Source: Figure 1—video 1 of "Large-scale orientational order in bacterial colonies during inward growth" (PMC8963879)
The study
The authors spread rod-shaped, nonmotile bacteria sparsely on a flat agarose surface and film the colonies as they grow. They study how crowded cells move and orient when several colonies surround an empty area and grow into it, and compare this with ordinary outward-growing colonies and with simulations.

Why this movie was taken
It is a second example of the basic observation of inward growth. The caption gives the cells as Bacillus subtilis strain BAK51, with the flagellin gene hag mutated so that they do not swim. All cells carry GFP (sfGFP from the Pveg promoter), shown here in greyscale: bright rods are cells, and the dark area is surface without cells. Single panel, fluorescence time-lapse. The experiment lasts 100 min; the methods give 5–10 min between images, but the exact interval for this movie is not stated. No clock or scale bar is visible in the first and last frames.

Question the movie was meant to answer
How are the rod-shaped cells oriented and how do they move as colonies grow into an enclosed empty area, and does this vary with time and position?

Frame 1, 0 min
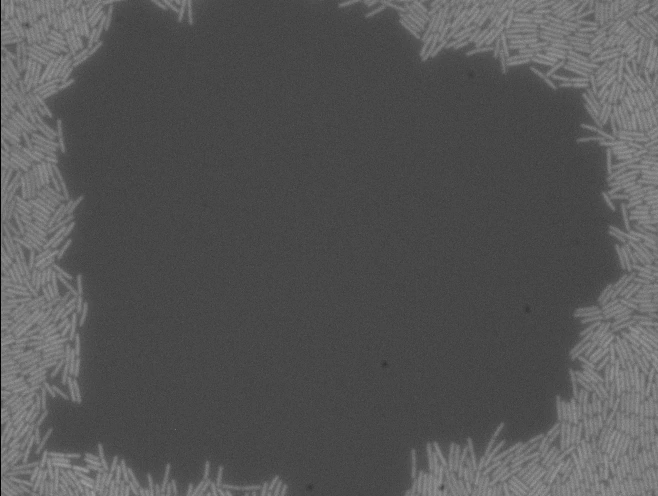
These *Bacillus subtilis* cells are rods that elongate along their long axis and divide across it, and the *hag* mutation removes flagellin so they cannot swim. Any movement must therefore come from growth: each lengthening cell pushes its neighbours, and the push passes through the packed layer toward wherever resistance is lowest, here the bare agarose. Constitutive sfGFP simply marks every cell body. In other rod-shaped bacteria, crowding makes neighbours align side by side, while growth-driven flow can rotate them. An ordinary colony spreads outward as its perimeter lengthens, but colonies enclosing a gap must converge on a shrinking perimeter, and the experiment asks how that geometry orients and moves the cells.

At the start, crowded colonies nearly ring a wide, cell-free area, still open at the top and bottom of the field. The cells look like a single layer, arranged in small patches of parallel rods that point differently from patch to patch, as expected where local packing sets alignment without a shared direction. The front is equally mixed: on the left several rods lie along the edge, whereas along the bottom many project into the gap. No common inward orientation is evident yet, and one frame cannot show flow. The centre holds no cells, so those that later fill it should come from the surrounding colonies.

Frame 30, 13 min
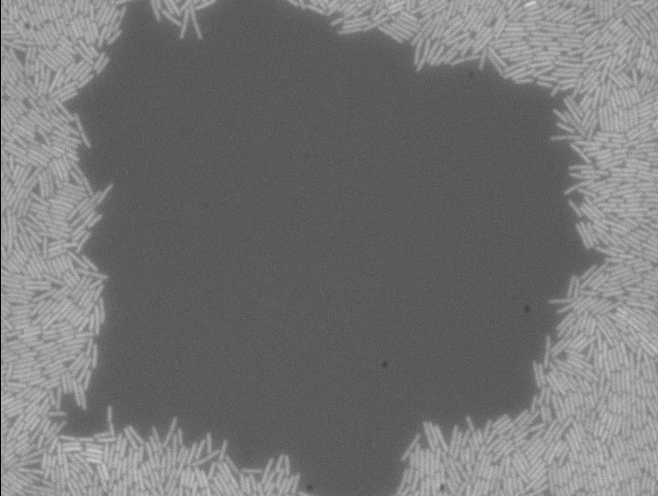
The surrounding colonies are now pushing their fronts onto the bare agarose by growth, so the cell-free area shrinks from every visible side at a roughly steady pace. The front moves about one cell length, somewhat farther on the right than on the left. Recognisable groups, such as the splayed rods at the top and the oblique pair on the left, are carried inward largely intact, as expected if elongating cells behind push them. The uneven advance may reflect how much growing tissue lies behind each edge.

Orientation responds locally. On the right, where several rods lay along the edge, the front now shows more oblique and inward-pointing rods, while lower on the left many still lie along it. Pressure from behind probably rotates loosely held edge cells, but there is still no shared inward alignment. A few brighter rods near the lower-left corner could be overlapping cells; the general brightening also affects bare agarose, so it does not indicate more GFP per cell.

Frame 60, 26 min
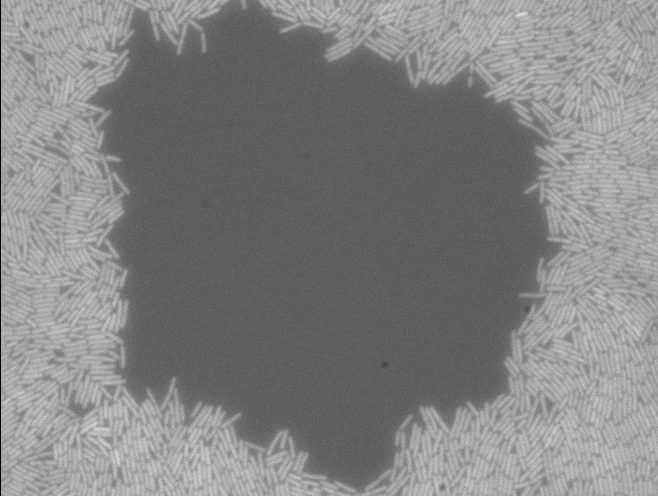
The surrounding colonies are now joining, so a ring of separate fronts is becoming one nearly closed boundary. The two lower colonies are about half a cell length apart at the bottom notch by 22 min and meet there by 26 min. At the lower-left corner, the left and bottom colonies merge around a small leftover pocket, while only a narrow opening remains at the top. Each front again advances about one cell length, more slowly at the top; the right front reaches a stationary speck on the agarose, so the cells are moving over the surface rather than drifting with it.

Alignment is growing locally. Rods behind the right front and along the lower-left part of the bottom now mostly point into the gap, but the tissue deep in the lower right still lies across the direction of closure. On the lower left, one oblique edge rod swings inward while its neighbour stays along the edge, with inward-pointing rods packed behind it. Growth pressure and the narrowing perimeter probably favour this rotation, but edge-parallel rods on the left show that inward order is still patchy.

Inside the left colony, one rod dims by 22 min and is dark by 26 min, leaving a dark rod shape among bright neighbours. That cell probably lysed and lost its GFP, though a void opening there is not excluded.

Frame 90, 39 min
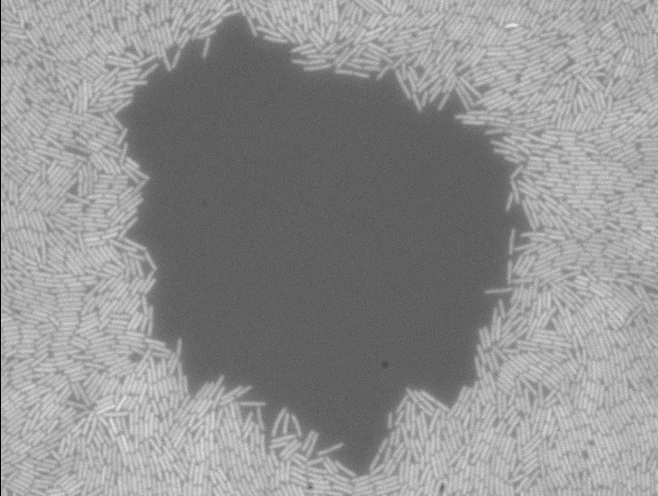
The surrounding colonies have now sealed the gap within the field: the fronts meet at the top, leaving a tapered notch there, while the bottom notch also fills. Each side front again advances about one cell length. The lower-left corner fills fastest, probably because two converging fronts feed it, and the leftover pocket behind it shrinks as growth squeezes neighbours into it.

Edge cells do not all turn inward. On the lower left, the edge-parallel rod swings obliquely and its neighbourhood becomes packed with inward-pointing rods. Yet along the bottom an oblique rod rotates the other way, until it lies nearly along the front, and oblique rods at the top give way to an edge-parallel row. New edge-parallel rods also appear on the right, in front of a broad block of inward-pointing cells. Inward order is therefore clearer behind the front than at it. Rods at the boundary, with fewer neighbours to confine them, are probably turned by off-centre pushes, whereas packed rods are held by their neighbours.

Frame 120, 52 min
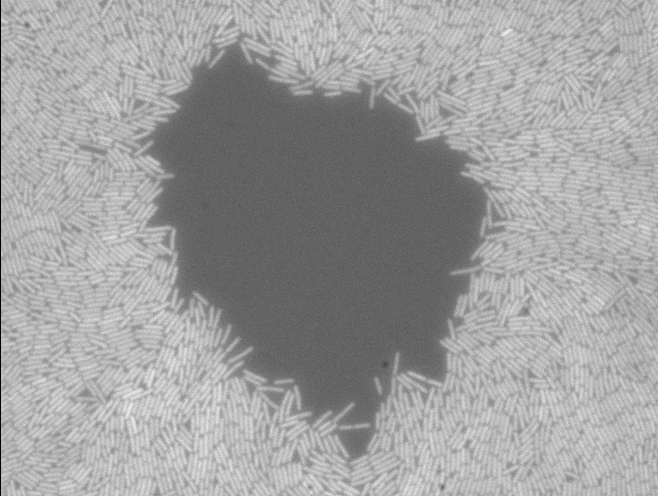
The surrounding colonies keep converging, and the lower-left corner closes fastest: its front advances about two cell lengths, against about one on the left, right and top. Two merged colonies feed this corner, so their combined growth turns the former recess into a nearly straight front. Packed rods behind it now fan toward the gap, and the edge-parallel cells that bounded the corner are mostly replaced by inward-pointing ones. Cells sharing a shortening boundary are probably squeezed sideways and drawn out inward, a flow that would turn rods toward the centre.

The outermost cells remain less ordered. On the left, one of two oblique rods swings along the edge and caps a block pointing inward; farther along the bottom, a few rods still lie across the front. At the bottom notch, an oblique rod turns until it spans toward the opposite side. At the upper right, edge rods bridge a small pocket, which then shrinks as neighbours press in.

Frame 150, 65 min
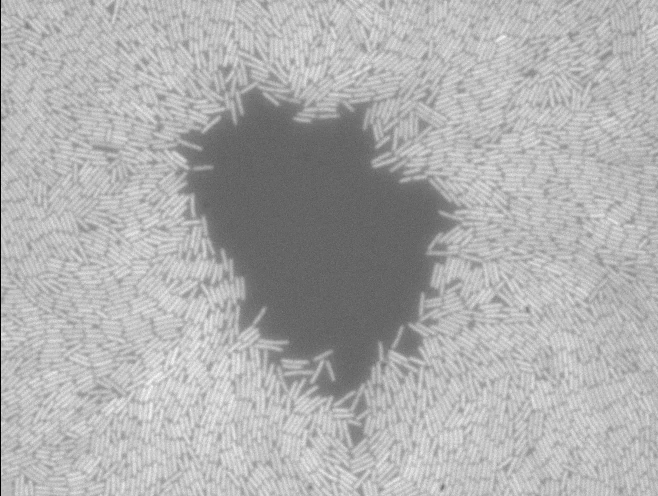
The converging fronts speed up although the gap loses area no faster than before: it shrinks by two fifths in this interval, at nearly the same area per minute as earlier. The left side and the upper right go from about one cell length to about one and a half, while the middle right continues at a little over one. As the same flow of tissue feeds a shorter perimeter, each stretch of front probably has to move farther to accommodate it. The top lags at less than one cell length, while its notch fills from both flanks. The flanks of the bottom notch also approach each other, nearly pinching off a small pocket.

Inward order strengthens on the right, where the edge-parallel rods have given way to inward-pointing ones in front of an aligned block. On the left, a projecting rod rides inward by more than its own length while still pointing into the gap, so the flow carries it without turning it much. Edge-parallel rows persist at the top and left. On the lower left, upright rods that pointed into the gap now lie along the edge, largely because the boundary itself has steepened, so orientation relative to the front can change with little cell rotation.

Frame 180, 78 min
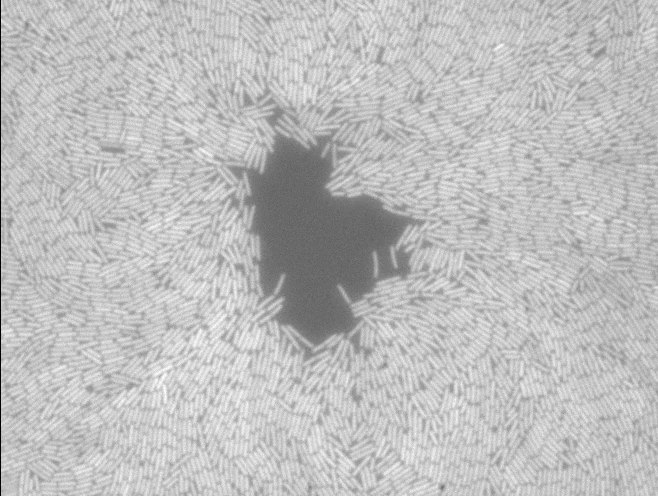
The converging colonies are filling the gap as tongues rather than as an even ring, and more than half of the remaining bare area disappears. The right-hand tissue splits into two lobes, each advancing two or more cell lengths, while the recess between them lags. The front has become more indented, so nothing appears to pull it smooth; growth behind each stretch pushes it forward.

Inward alignment now dominates in both lobes. The cluster at the upper lobe's tip travels inward still pointing into the gap, and the once-mixed lower lobe becomes a block of inward-pointing rods. This fits a converging flow that squeezes cells sideways while stretching the layer inward, probably turning rods along it.

The boundary still breaks that order. A column of rods lies along the left edge although that front advances too, and isolated rods stand across the lower lobe's tip and the recess. At the top, the edge-parallel row becomes oblique as its flanks converge, while the bottom notch packs almost completely shut.

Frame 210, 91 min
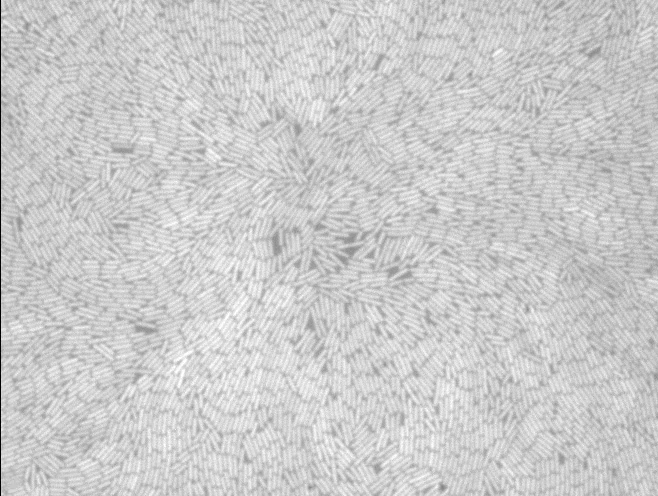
The converging colonies have closed the gap into a nearly continuous sheet, leaving only slivers between misaligned rods. The upper right lobe meets the left front by 87 min, isolating a small lower gap that fills by 91 min. The bare area shrinks at a roughly steady rate as its perimeter collapses, so the last edges rush in fastest. This supports a supply of tissue feeding a shrinking boundary: bright rods at the upper right barely shift, while cells at the edge move several lengths.

Right-hand lobes and the tissue below still mostly point toward the closure site, probably reflecting the inward stretching described earlier. At the site itself, rods from different directions meet at sharp angles. Upright rods from the left edge and right recess are packed in before turning inward; one lone lower-left rod rides inward over its own length almost unrotated until at least 87 min. Closure thus traps the boundary's disorder. With no gap left to absorb growth, pressure probably rises here.

Well behind the lower-left front, a second dark, rod-sized slot appears abruptly by 83 min where bright rods were packed at 78 min. Like the earlier one on the left, it is probably a cell that lysed, though a void opening between rods is not excluded.

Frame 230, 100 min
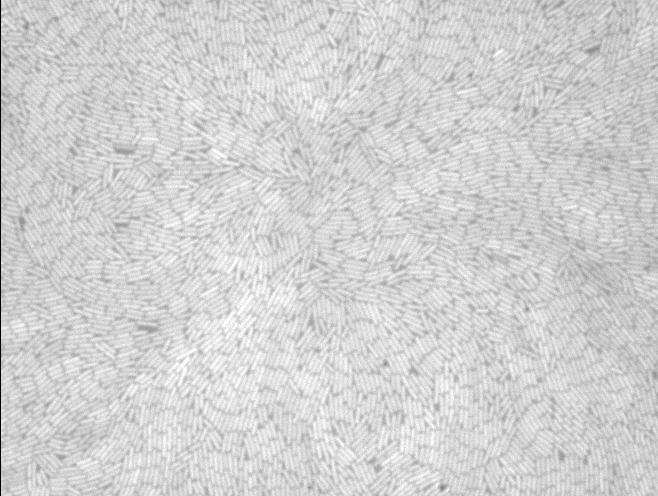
The colonies now form one confluent layer, and inward flow stops because no bare area is left to take it up. The central slivers close mostly by 96 min as splayed rods draw together into side-by-side bundles. After that, tissue shifts by less than a tenth of a cell length, both beside the site and out to the field's margin, where it had been moving inward throughout the earlier closure. The halt is therefore shared by the whole visible layer. Lower-right and bottom-notch pockets shrink but persist, and some far from the centre outlast the closure, perhaps because neighbouring rods bridge them.

The packed layer retains the flow's imprint: rods above, below and to the right point broadly toward the closure site, and so do many farther out on the left, with no measurable loss of alignment. Just left of the site, however, a coherent block of nearly upright rods from the old edge tilts slightly but stays locked against rods arriving from the right, leaving a seam of mismatched orientations. Rods fan around the two ends of this seam, about six cell lengths apart. Any continued growth must now raise pressure or find another outlet; in *E. coli* colonies under agarose the layer eventually buckles into the third dimension (PMC6180060), but no second layer is evident yet.

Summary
Nonmotile *B. subtilis* should move here only by growth: elongating, dividing rods push neighbours toward bare agarose. At 0 min, separate colonies partly ring a wide gap, as a single layer of small, differently oriented patches. They join into a closed boundary between about 26 min (bottom) and 35 min (top). The gap loses area at a nearly steady rate, about 5% of its starting area every 4 min, easing only late, so the fronts speed up as the perimeter shrinks: on average from a little under one cell length per 13 min to about one and a half by 65–78 min, and more than two at the right-hand lobes. At 91 min only slivers remain, and by 100 min the layer is confluent and still. Most of the tissue that fills the gap flows in across the edges of the field; tissue already in view expands by only about 5% in 22 min. The push therefore appears to come largely from the wider colony outside the view. Tissue behind the front moves inward more slowly with distance: a bright pair at the upper right shifts about two cell lengths between 26 and 100 min. Between 52 and 74 min this flow stretches the layer inward by about 17% and squeezes it sideways by about 12%. Followed as they move, patches that first lay across the direction of closure turn part-way toward it, while inward-pointing patches keep their direction.

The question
The movie largely answers it for this one gap. Cells move inward everywhere, at similar speed across the visible layer at first and later much faster near the gap; all stop once it closes. On a scale from −1 (across) to +1 (toward the closure site), mean orientation within about four cell lengths of the front rises from near 0 at 0 min to 0.2 at 26 min, 0.4 at 52 min and 0.4–0.5 at 70–78 min, then is trapped with little change after 91 min. Order depends on position: it is strongest a few cell lengths behind the front, weak in the outermost rows throughout, late on the lower right, and lost just left of the site, where edge-parallel rods are buried. These values come from local image texture, not single-cell outlines. There is no outward-growing colony here for comparison; in *E. coli* colonies growing outward under agarose, edge cells also tend to lie along the boundary (PMC6180060).

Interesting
1. Two rod-sized places go dark within packed tissue: a left one that dims by 22 min and is dark by 26 min, and a lower-left one that appears between 78 and 83 min. Both then move inward with their neighbours, unlike stationary specks on the agarose. The sudden darkening is clear; lysis with loss of GFP is the likely cause, a void between rods the alternative. Phase contrast with membrane and death stains would distinguish these.

2. The front becomes lobed by 78 min instead of rounding up. Uneven tissue supply, friction or blocks of aligned rods could cause this; the lobes are clear, the cause a guess. Repeating closure with different initial gap shapes, and with spherical mutants, would test it.

3. Closure leaves an elongated seam whose two ends are half-turn orientation defects (+½ each), about six cell lengths apart, at 96 and 100 min. Together they make the full turn that inward alignment around a closed site requires, so a single aster is absent here. Whether the buried edge-parallel rods caused this split is a guess. Repeats with rounder gaps would test it, and longer imaging would show whether second layers start at these ends.

